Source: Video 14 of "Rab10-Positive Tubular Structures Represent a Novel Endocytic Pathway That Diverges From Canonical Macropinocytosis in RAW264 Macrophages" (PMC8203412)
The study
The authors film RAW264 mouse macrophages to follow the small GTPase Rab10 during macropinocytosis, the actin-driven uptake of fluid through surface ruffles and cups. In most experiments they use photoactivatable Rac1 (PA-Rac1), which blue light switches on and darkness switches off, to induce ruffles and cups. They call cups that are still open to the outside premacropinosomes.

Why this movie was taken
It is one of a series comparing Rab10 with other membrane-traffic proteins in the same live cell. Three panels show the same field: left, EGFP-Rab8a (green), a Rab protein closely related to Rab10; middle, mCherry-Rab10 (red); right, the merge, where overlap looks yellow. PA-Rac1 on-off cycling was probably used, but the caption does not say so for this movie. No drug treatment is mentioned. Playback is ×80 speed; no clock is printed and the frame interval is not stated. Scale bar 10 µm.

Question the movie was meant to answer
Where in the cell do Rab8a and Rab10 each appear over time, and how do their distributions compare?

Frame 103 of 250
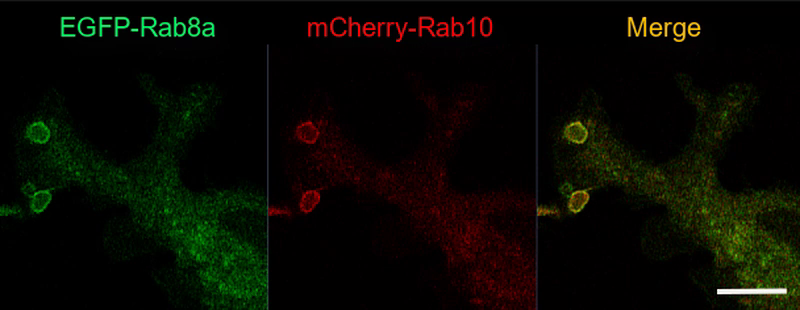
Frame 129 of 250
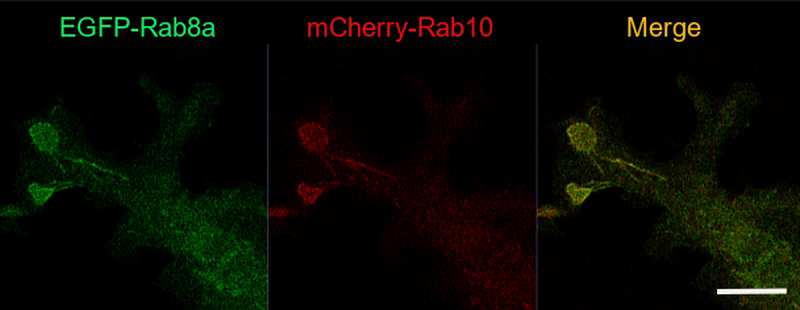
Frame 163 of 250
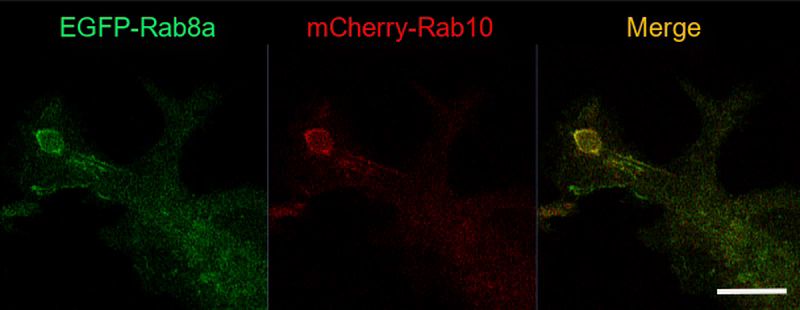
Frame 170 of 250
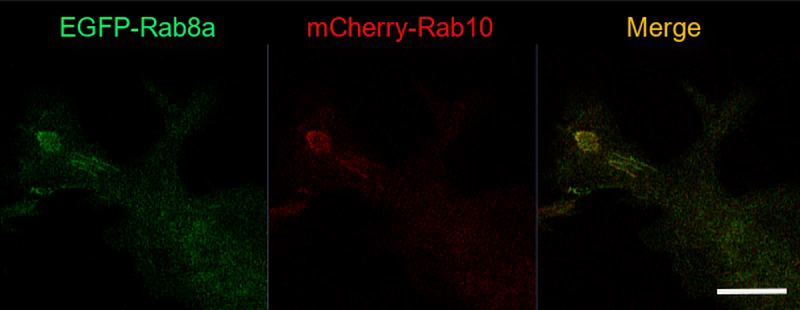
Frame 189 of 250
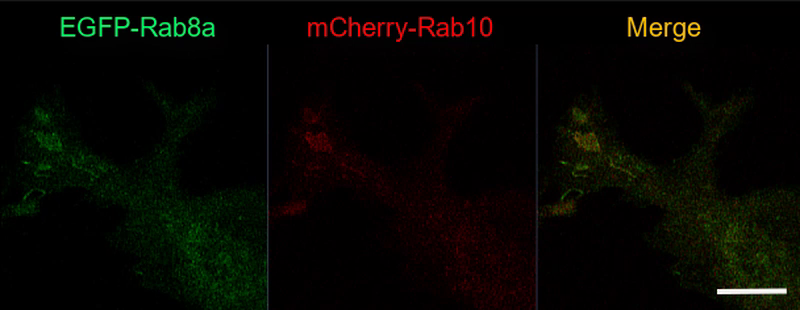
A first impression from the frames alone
A cup-sized compartment seems to be consumed through a long Rab tubule instead of moving inward or simply flattening. Seen: a tail joined to the rim lengthens to roughly 11 µm while the body turns from oval to triangular. The body then collapses within a few recorded images, while the line remains. Established: a macropinocytic cup is usually expected to seal and mature, or to reopen onto the surface. Inference: this may be a third outcome, in which membrane leaves an (unsealed?) cup through a Rab8a/Rab10 tubule until little cup remains. The line follows the cell edge, so part of it may be plasma membrane seen edge-on.

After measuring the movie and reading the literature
Open drinking cup collapses after sprouting tubes
In one macrophage, a fluid-drinking cup sprouts a long Rab-coated tube and then collapses where it stands; the source paper was written to report this outcome and shows this very cup in a figure.

A macrophage arm carries two Rab8a/Rab10-coated compartments. The first reader saw the lower one grow a tail along the arm's concave edge, become triangular and collapse, and proposed that the cup is consumed through a tubule.

The description holds, for one compartment in one cell. The file has 67 distinct images, not 250. A tail is visible at f103 and reaches 9-11 um by f144. The outline falls from 9.3 um2 at f121 to 5.0 at f144 and 0.6 at f151, so the final collapse takes two images, about 20 s on an inferred interval. One correction: the triangle partly comes from a second small ring pressed against the oval.

The line is not merely the cell edge. That edge carries no line before the tail grows; the line is sometimes double and later breaks up. The upper cup sends similar tubules through the arm's interior.

Consumption through the tubule is only partly supported. From f125 to f140 the body loses about 5,000 units of EGFP while the tubule gains about 9,000, which fits transfer or fresh recruitment. During the collapse both fall, their sum from about 36,000 to 14,000, while the upper cup keeps about 75%. In nocodazole one cluster also dims without long tubules. Rab release, return of membrane to the surface or loss of focus may contribute. Rab fluorescence is not membrane, and there is no volume or dye here.

Tubulating cups that shrink in place appear in 2 of 2 untreated movies opened; in Movie 8 the tubules outlast the cups. In the nocodazole movie long tubules are missing.

The paper reports this outcome as its main result. Fig. 3 shows by FM4-64 that such cups are open, Fig. 4B shows a tip cup with the same geometry on microtubules, and Fig. 7F displays this same cup and edge tubule. The Discussion suggests that fluid returns outside while membrane travels in the tubules. The 'third outcome' is the paper's own conclusion.

A small residue: with a channel-neutral mask Rab10 falls faster than Rab8a in 2 of 4 collapses in this cell, weakly in one, not in one. The cause is untested and the closest Rab8a and Rab10 papers could not be opened. It is a lead only.

Verdict: real, correctly seen, already the source paper's headline; low interest.

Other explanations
1) Line is the folded cell edge: about 7%. For: it runs about 4-6 px (0.6-0.9 um) inside the edge. Against: no line on that edge at f80-99, growth from the rim, double strands, later fragmentation.
2) Cup leaves the focal plane: about 5% as the whole account, 20% as a contributor. For: one plane, abrupt fall. Against: tubule, green remnants at the cup site and the upper cup stay in focus.
3) Last step is reopening or flattening onto the surface and/or Rab release: about 50% as mechanism of the last step, compatible with earlier tubulation. For: abrupt; both pools fall; Rab10 falls faster than Rab8a; lacy green remnants. Against: nothing here tests it directly, for lack of a membrane marker.
4) Bleaching or display scaling: rejected as main cause; the upper cup keeps about 75% of its signal, so up to a quarter of the fall could be global.

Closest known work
PMC8203412 (source, opened): same phenomenon, same cell. Left as new: only the cup-tubule signal balance and the order of Rab loss, neither established here. PMC9630563 (opened, passages): review of sealed macropinosomes shrinking into tubules through ion efflux and SNX proteins; differs because the macropinosome is closed. PMC6304745 (Wall 2019, Rab8a) and PMC7560233 (Liu 2020, Rab10): tried, not available; known only through the source's description, so prior report of the Rab order cannot be excluded. PMC8325962 (JIP4/Phafin2 recycling tubules): abstract only; tubules after internalization.

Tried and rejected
Cell-edge explanation (no line before the tail grows). Bleaching or display change as main cause (upper cup as control). Channel misregistration (0 px). Repeated frames (67 distinct images; 'a few recorded images' is two intervals). Signal conservation during collapse (failed: both pools fall). A general rule that Rab10 leaves first (failed: 2 of 4 clear, 1 weak, 1 absent). My earlier green-chosen masks (ratio down to 0.08) exaggerated the Rab10 loss and are replaced by the channel-neutral mask of a check. The fixed box areas merge two touching rings.

